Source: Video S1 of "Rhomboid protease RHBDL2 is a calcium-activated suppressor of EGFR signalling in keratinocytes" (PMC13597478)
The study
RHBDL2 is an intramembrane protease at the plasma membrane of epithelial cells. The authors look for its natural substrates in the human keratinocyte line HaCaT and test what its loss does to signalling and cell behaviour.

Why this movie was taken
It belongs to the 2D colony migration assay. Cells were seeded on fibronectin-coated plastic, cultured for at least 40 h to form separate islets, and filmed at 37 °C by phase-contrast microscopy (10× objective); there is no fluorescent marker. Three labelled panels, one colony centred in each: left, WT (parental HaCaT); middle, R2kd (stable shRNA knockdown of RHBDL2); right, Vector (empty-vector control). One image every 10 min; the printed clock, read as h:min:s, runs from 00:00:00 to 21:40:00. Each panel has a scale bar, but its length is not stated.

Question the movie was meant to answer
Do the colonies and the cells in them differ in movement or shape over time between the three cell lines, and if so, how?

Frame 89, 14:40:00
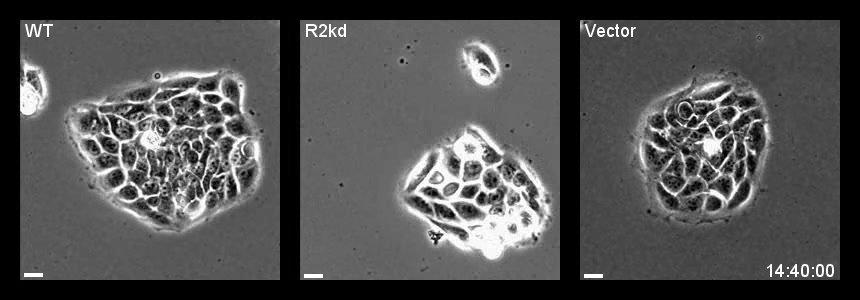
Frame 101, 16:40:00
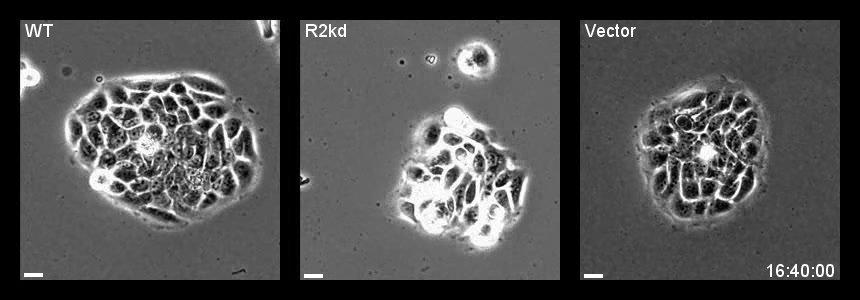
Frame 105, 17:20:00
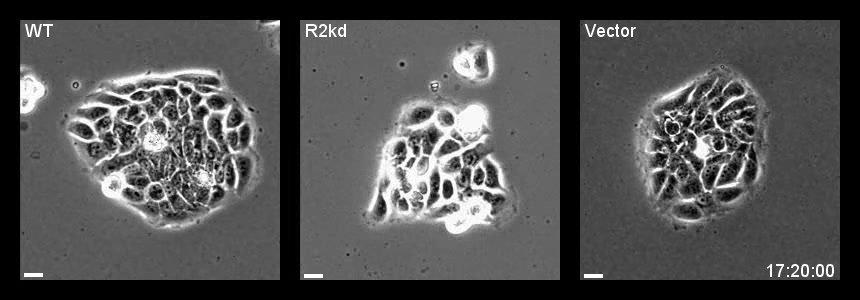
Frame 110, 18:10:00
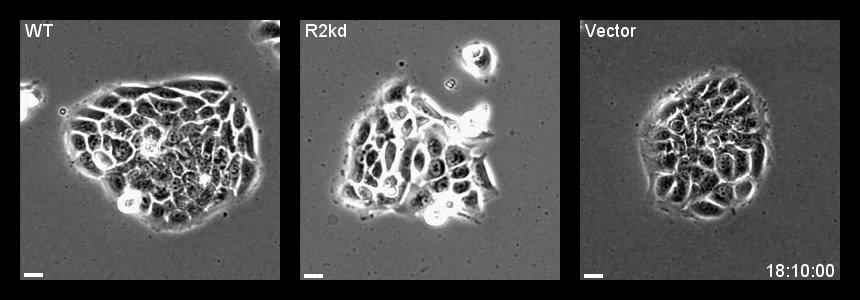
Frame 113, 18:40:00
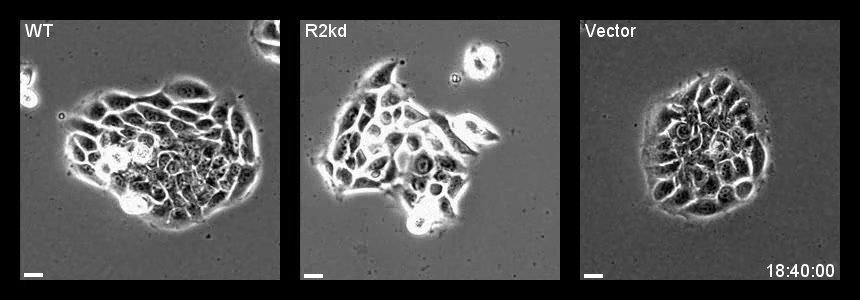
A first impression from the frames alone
Small R2kd fragments stay almost where they were left while the parent islet travels. The pair stranded at 14:40 rounds and respreads repeatedly but stays within a small fraction of an islet width for 7 h. The three-cell island also hardly shifts between 19:30 and 20:30, until cells from the body reach it. Both spread on fibronectin. Inference: knockdown need not make every cell or small group displace more. The travel may be a collective property requiring enough cells to sustain one polarity, while pairs or triplets pull against each other.

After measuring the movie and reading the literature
Stranded knockdown cell pair stirs, barely travels
In one movie, the single pair of skin cells left behind by a wandering RHBDL2-knockdown colony stayed in place for seven hours, although its cells kept changing shape and once swung most of the way round each other, as paired skin cells are known to do.

The test the claim needs, speed against group size in all three lines, cannot be run: the movie holds one severed adherent pair, no usable single knockdown cells and no control pair fully in view. The collective cause is therefore untested.

What is seen is narrower. As the RHBDL2-knockdown islet moves down, two cells at its upper tip are drawn out on a thin bridge and cut off between frames 88 and 89. In 1 of 1 such pair, the centroid ends 5.6 px from its start after seven hours and never strays more than 14.3 px, about a third of its width; displacement does not grow with time. The islet ends 75 px away, and 0 of 89 overlapping seven-hour windows of the islet were as still. A fixed speck moves 1-2 px, so the stage is not responsible. One measure does not separate them: one-hour footprint overlap is 0.80 for both.

The pair is not at rest. Its texture moves at 4.0 px per 10 min, between the knockdown islet (5.8) and the controls (2.2 and 1.4), though some of this is shape change. One cell is usually rounded and bright. Between frames 108 and 117 it passes from left over the top and right to the bottom, about 250-270 degrees, then turns partly back. That is one episode; for much of frames 101-109 there is little rotation. I infer, at about 40%, that the two cells partly circle and partly pull against each other. This is known behaviour: two-cell rotation is a scored property in a study using HaCaT, which also finds more persistence at higher density under EGF (PMC6131553), and breast cancer doublets rotate more strongly.

Several results go against a size rule. The three-cell island is separate for only 30-40 min, and the large islet is sometimes as still over that time. Its tip was already nearly still while joined to the islet, so stranding may select cells that failed to follow. WT and Vector islets are large yet static, so size is not enough. The rounded partner may be unhealthy. For a size rule, the pair's tip advanced about 27 px before severing and then stopped, and the second fragment moved about 30 px after rejoining: one case each.

The source paper tracked cells within colonies, and the text I read does not mention fragments. No figure or supplement could be opened. The result is an ordinary behaviour seen once in a new setting. Filming single cells, pairs and larger groups of all three lines, scoring rotation and translation separately, would decide it.

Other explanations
1. Selection by stranding (about 25%): fragments exist because their cells failed to follow, so they are enriched for anchored or weakly motile cells. For: 1 of 2 fragments (flank island) had a nearly stationary tip while still joined. Against: the other one (the pair) was advancing before severing, and the flank island moved again after rejoining. Untested.
2. Unhealthy or poorly attached partner (about 20%). For: phase-bright rounded cell for most of 7 h. Against: the other cell respreads repeatedly and internal motion continues. No viability marker.
3. A group-size requirement for polarity (about 12% as main cause). For: the pair's tip moved before severing and not after (1 case); the flank island moved on rejoining (1 case). Against: the flank island was still while joined to more than 30 cells; WT and Vector islets are large yet still (so size is not sufficient); rejoined fragments may be pulled. Untested.
4. Stage, splice or mask artefact (under 3%): speck steady to 1-2 px over frames 109-131, outlines checked frame by frame.
Not usable either way: rounded bodies arriving at frames 22-33 and leaving at 80-84 move fast but look loose.

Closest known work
Nearest opened: PMC6131553 (passages). A HaCaT and primary keratinocyte study in which two-cell colony rotation is a scored parameter, previously used to predict keratinocyte stemness, and migration persistence under EGF rises with cell density. Same: pairs rotate, and more neighbours give more persistence. Differs: EGF or serum stimulation, mostly sheets, no RHBDL2 loss, no severed fragments. Left as new: only that one pair severed from a moving R2kd islet behaves this way.
PMC8491951 (passages): MDA-MB-231 doublets almost invariably rotate (example about 7 turns in 900 min, with reversals), and dense cells move more persistently than free single cells. Differs: breast cancer line, far stronger rotation than here.
Tate 2015, J Dermatol Sci, 'Rotation is the primary motion of paired human epidermal keratinocytes': not opened, title seen only as reference 35 of PMC6904747 (passages opened).
PMC5575354 (passages): model in which train persistence depends on cell number and adhesion.
PMC9943890 (passages): T84 colony rotation depends on size and shape; in its simulations very small colonies do not rotate.
PMC10392064 (passages): EGF/EGFR raises oral keratinocyte cell and colony motion; no pair analysis found.

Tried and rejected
1. Stationarity as a stage or mask artefact: rejected.
2. 'Immobile' pair: rejected; local speed is above both controls and the cells change position once.
3. Three-cell island as independent support: rejected; isolated 30-40 min, tip already nearly still before isolation.
4. Sustained rotation over 7 h: not supported; one swing, then partly reversed, and angle markers fail in several frames.
5. Fast rounded bodies at frames 22-33 and 80-84 as counterexamples: rejected, they look loose.
6. Edge-versus-interior comparison: gave no edge points for WT and Vector, so not used.
7. One-hour footprint overlap as a separator: failed, 0.80 for both pair and islet.
Could not be run: speed against group size, single R2kd cells, control pairs, separating rotation from shape change, viability.

